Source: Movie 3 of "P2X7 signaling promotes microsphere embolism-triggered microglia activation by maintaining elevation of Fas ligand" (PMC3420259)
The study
The authors block small brain vessels of rats and mice with injected microspheres, and use cultured microglia to test how P2X7 and FasL relate to microglial activation and movement.

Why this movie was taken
It is one of three chemotaxis recordings; the other two show untreated wild-type and P2X7 knockout cells. Here, primary microglia from the cortex of 1-day-old wild-type mice were preincubated with a FasL antibody (8 µg/mL). A micropipette with its tip at the centre of the field slowly releases ATPγS (1 mM), an ATP analogue, to form a gradient. Single greyscale panel, phase-contrast time-lapse according to the methods, 20x air objective, no fluorescent marker. The methods give a 30-min recording; with 31 frames this would be about 1 min per frame (inferred). No clock or scale bar is visible in the first and last frames.

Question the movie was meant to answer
What do microglia preincubated with FasL antibody do, in shape, processes and position, while ATPγS is released from the pipette?

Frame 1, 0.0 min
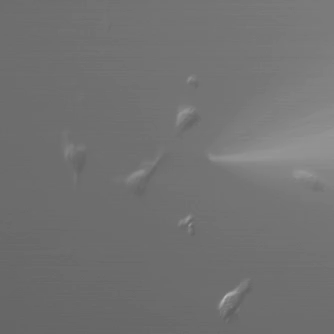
Microglia, the brain's resident immune cells, are confronted here with a point source of a damage signal. Injured cells leak ATP, and microglia are known from other work to read it through purinergic receptors. Gi-coupled P2Y12 steers actin-driven process extension and migration toward low concentrations, while P2X7, a cation channel, needs much more nucleotide to open. ATPγS resists hydrolysis, so its gradient should outlast one of ATP, though it cannot be seen here. The antibody presumably occupies FasL on the cell surface; whether it blocks FasL or also clusters it is not visible. The test is whether cells treated this way still extend processes and move up the gradient.

At the start, the microglia are sparse and mostly separate, so each must respond largely on its own. They are already polarised to different degrees: the cell left of the pipette tip carries a long process on its source-facing side, but this runs some 25-30° off the line to the tip, into the gap between the tip and the compact cell just above it. The lowest cell is elongated with one thick extension, and the far-left cell has short processes at both ends. With no earlier frame, none of these orientations can be called chemotaxis. The two smallest bodies could be rounded cells or fragments, and the cell beside the shaft is blurred by the pipette.

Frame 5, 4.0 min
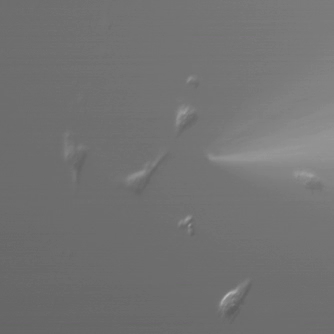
The microglia are remodelling their edges without moving their bodies, so the actin machinery is active but no migration up the gradient is visible yet. The cell left of the tip holds its soma in place while its long process becomes straighter and reaches slightly farther, and the faint extension at its opposite end withdraws. That looks like a polarity being sharpened, probably by protrusion at the front and myosin-driven retraction behind, but the process already pointed this way at the start.

The other cells do not share one direction. The cell above the tip draws in its flank and narrows into a tapered end that points not at the pipette but toward the process end of its neighbour, the cell left of the tip; whether the two sense each other is not visible. The far-left cell keeps both processes and begins to sharpen its blunt upper corner on the pipette side, while the lowest cell slims its extension without lengthening it. A small nucleotide should diffuse across these distances within minutes, so slow arrival alone probably does not explain the still somata. Ordinary, undirected ruffling and an early, weak response both remain possible.

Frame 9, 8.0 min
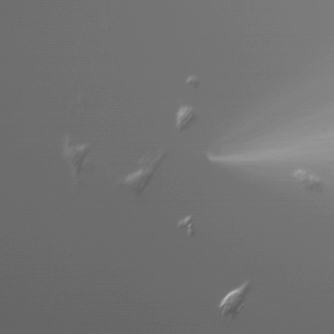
The microglia keep reshaping their edges, but this activity still does not add up to migration: after eight minutes of ATPγS every soma is essentially where it was. The cell left of the tip gains no ground with its long process. Instead it puts out a faint, broad lobe from the flank near the process base late in the interval, while a thin extension reappears at its rear. That weakens my earlier reading of a sharpening polarity; protrusion now seems to be competing at several sites, as when Rac-driven actin assembly is not confined to one front.

The cell above the tip holds out its sharp taper until about 7 min, then pulls most of it in within a minute, becoming more compact although it lies close to the source. So quick a loss suggests contraction of a weakly attached process. The far-left cell flattens into a triangle, with a corner spreading toward the pipette side and its other processes thinning by 8 min, so one edge is compatible with weak sensing. The lowest cell barely changes. In the companion recording of untreated wild-type cells, several somata are already shifting toward the tip this early, so low responsiveness of such cultures in general is a less likely explanation than something particular to this preparation, possibly the antibody.

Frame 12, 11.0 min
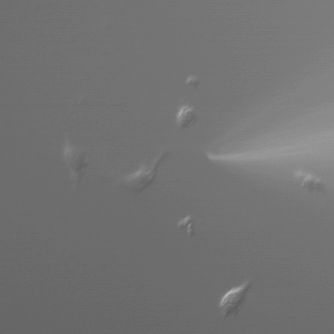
The microglia keep protruding and retracting, but the protrusions are short-lived and no soma moves up the gradient. The far-left cell pulls back the corner it had spread toward the pipette side; a small projection forms lower on the same flank by 9 min, then is drawn in as the cell becomes more oval. Its upper process also shortens markedly, leaving only a faint stub by 11 min. That weakens my reading of the corner as weak sensing, since a stable front should be reinforced rather than replaced.

The cell left of the tip absorbs its flank lobe into a broader body, while its long process bends without gaining clear ground and its rear stays spread. Adhesion at both ends could be holding it in place, though traction cannot be seen. Nearest the source, the cell above the tip loses its remaining taper and rounds up, perhaps through cortical contraction; whether high ATPγS or P2X7 opening contributes is a guess. The lowest cell broadens slightly behind an unextended process. The two smallest bodies stay unchanged, making inert fragments more likely than responsive cells.

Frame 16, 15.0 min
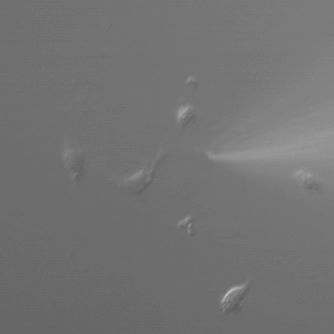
The microglia are still spending their actin activity on local reshaping rather than travel, and halfway through the recording no soma has clearly advanced up the gradient. The cell left of the tip shows this best: a ruffle rises on its flank at 12 min and by 13 min has merged into the base of the long process. The process then looks broader and curved, but its end gains no clear ground and the soma stays behind, its rear still spread. Actin assembly probably continues near the front without the coordinated rear release that would pull the body forward.

The far-left cell broadens its upper flank on the pipette side while its lower end condenses into a small knob, but earlier corners here were withdrawn, so this may not last. The lowest cell trims its rear slightly. Nearest the source, the cell above the tip stays compact without visible swelling or blebbing, which gives no support to strong P2X7-driven injury, though milder channel opening would be invisible.

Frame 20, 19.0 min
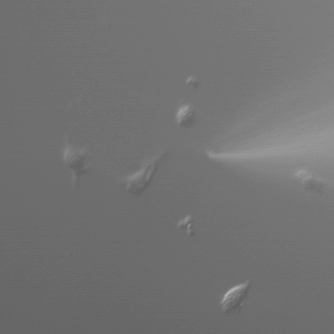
The cell left of the tip now shows the most coordinated change so far: its spread rear draws in by about 17-18 min to a short, blunt spur, while cytoplasm fills the base of the long process, making it thicker and straighter. I noted earlier that rear release was missing; it has now partly happened, probably through myosin contraction and loosened adhesion, with the spur perhaps marking what still holds. Yet the process end gains little clear ground and the soma barely shifts, so this is a shape consistent with polarising, not yet migration. Another faint lobe along the process shows that its flank is still protruding.

The far-left cell keeps its short upper process and, from about 17 min, extends a new projection low on the pipette-side flank, while its lower end thins into a tail. Earlier projections there did not last. The lowest cell puts out fine spikes at its rear at about 16-18 min and then trims them without advancing, and the cell nearest the source stays round. The cell beside the shaft briefly trails a thin process on the side away from the tip at 16-17 min, so it too remodels without approaching, though pipette blur limits that reading.

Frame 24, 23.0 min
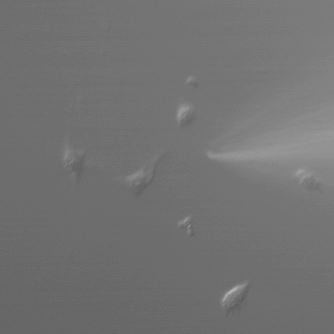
The cell left of the tip loses the coordinated shape it had built, so its rear release did not lead to migration. Its flank lobe swells at 20 min, then collapses by about 21 min. Cytoplasm settles back into the soma, leaving the long process thinner and bent, while the rear spreads again into a thin extension and a lower corner. My 19-minute reading of polarising therefore described a transient state. Probably the front never gained enough adhesion or sustained actin assembly to hold the contents drawn into it, though neither is visible.

The far-left cell holds its low pipette-side projection to about 20 min, then withdraws it to a stub by 22 min and loses it by 23 min. Its upper process, which does not point toward the tip, becomes slightly more prominent, and small ruffles appear on the flank facing away from the pipette at 22-23 min. Repeated loss of source-facing protrusions argues against stable gradient guidance, but does not show that the antibody is the cause. The cell nearest the source stays rounded, and the lowest cell holds its place with only slight fringing at its rear.

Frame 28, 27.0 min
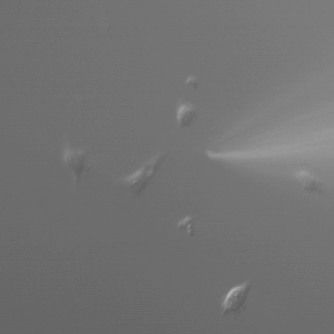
The cell left of the tip starts another round of redistributing its contents without travelling. At 24 min the far end of its long process bends toward the source and reaches slightly farther than before, its closest approach so far, but by 27 min this gain is gone and the end has become faint. From about 26 min, cytoplasm refills the base of the process, turning the bent process and rounded soma into a straighter spindle by 27 min, while the rear extension stays out and the soma holds its place. Having filled and emptied this process once already, the cell looks more like it is cycling between contraction and spreading than building a lasting front. Actomyosin tension against persistent rear adhesion could do this, but neither is visible.

The far-left cell shortens its upper process and widens its upper pipette-side corner over a narrow tail, and at about 26 min it pushes another small projection from the low pipette-side flank, which is smaller by 27 min, again without net movement; its softer outline may partly be a focus change. The lowest cell becomes slightly stubbier, with a small spike at its rear, away from the source. The cell nearest the tip stays round, so close exposure still triggers no visible outgrowth.

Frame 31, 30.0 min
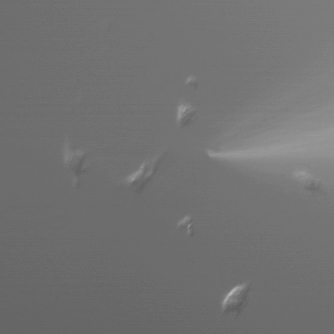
The microglia end the recording as they began, active at their edges but anchored: after 30 minutes of ATPγS no soma has advanced toward the source, and every cell's distance from the tip is within about 3% of where it started. The cell left of the tip shortens its rear extension by about 29 min while its process flank bulges, breaking up the straight spindle. The process end becomes faintly visible slightly farther out, but this is within its earlier range, so it looks like another turn of the same protrusion-contraction cycle.

The far-left cell rounds its upper pipette-side corner, pushes its small lower projection on that flank out again and gathers its tail into a knob. The cell nearest the source becomes slightly angular, a hint that its cortex can still remodel, but it sends no process toward the tip.

Actin dynamics therefore persist without lasting direction or net travel. In the companion untreated wild-type recording, by contrast, several cells converge on the tip. The difference fits FasL antibody impairing chemotaxis, perhaps downstream of nucleotide sensing, but these are single recordings, and a control antibody is needed to attribute it to FasL.

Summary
Microglia can read extracellular nucleotides through purinergic receptors; moving up a gradient requires a sustained actin-driven front, adhesion and rear release. In this movie these FasL-antibody-treated cells remodelled for 30 minutes without travelling toward the ATPγS source; each cell's distance from the tip ended within about 3% of its start. The cell left of the tip already had a long process on its source-facing side at 0 min, though some 25-30° off the line to the tip. It raised flank lobes (about 8 and 12 min), drew in its rear and filled the process base by 17-19 min, emptied it by 21-23 min, reached slightly farther at 24 min, lost that gain and refilled the base at 26-27 min, then bulged again by 30 min, with its soma held in place. The far-left cell repeatedly extended and withdrew corners and projections on its source-facing side (about 8, 9, 17-20 and 26-30 min). The cell nearest the tip held a taper, not aimed at the source, until about 7 min, was compact by about 11 min and became slightly angular at the end. The lowest cell shortened by about a fifth, drawing in its rear and, less conspicuously, its front. Front and rear activity therefore occurred, but was not sustained in one direction, probably because adhesion and contraction were not coordinated.

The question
These microglia stay alive to shape change but show no convincing chemotaxis. Processes and lobes form and withdraw, yet no process makes a lasting advance toward the tip and no soma approaches it; compare 0, 15 and 30 min. The cell left of the tip comes closest to a polarised response at 19 and 24-27 min, but neither shape lasted. In the companion recording of untreated wild-type cells, at least five cells moved in, closing roughly 20 to 80% of their distance to the tip, so wild-type microglia can migrate in this assay. In the P2X7 knockout recording the cells near the tip mostly stayed put, as here. The movie thus answers the descriptive question clearly for these few cells, and the contrast supports a role for FasL, but only partly: there is one field per condition, no control antibody or pre-release period, and the gradient is invisible. The companion movies have 44 frames against 31 here, so the 1-min interval is an inference and rates should not be compared closely.

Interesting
First, the cell left of the tip fills, empties and refills its process base over roughly 8 minutes. This could be an actomyosin cycle working against fixed adhesions. I am fairly sure of the shape change, but one cell and two fillings do not establish a rhythm. Longer imaging of F-actin and myosin, with ROCK or myosin inhibition, would test it.

Second, the cell nearest the source draws in its tip-facing flank and rounds, without visible blebbing. Some untreated wild-type cells also round up late in their recording, after moving closer to the tip, so rounding need not come from the antibody. High ATPγS, perhaps through P2X7, could favour contraction over protrusion; spontaneous rounding is equally possible. Confidence is low. Calcium imaging across measured doses, vehicle pipettes and P2X7 blockade would separate these.

Third, the far-left cell reuses similar sites for successive processes, and the lowest cell shortens from both ends without shifting. In the untreated recording, migrating cells leave long thin tails behind, as if their rears also cling but their fronts pull on. Here persistent adhesions may limit travel, or the fronts may simply pull too weakly; the reading of shape is moderately confident, the mechanism a guess. Labelled paxillin, substrates of different adhesiveness and a control antibody would test it.

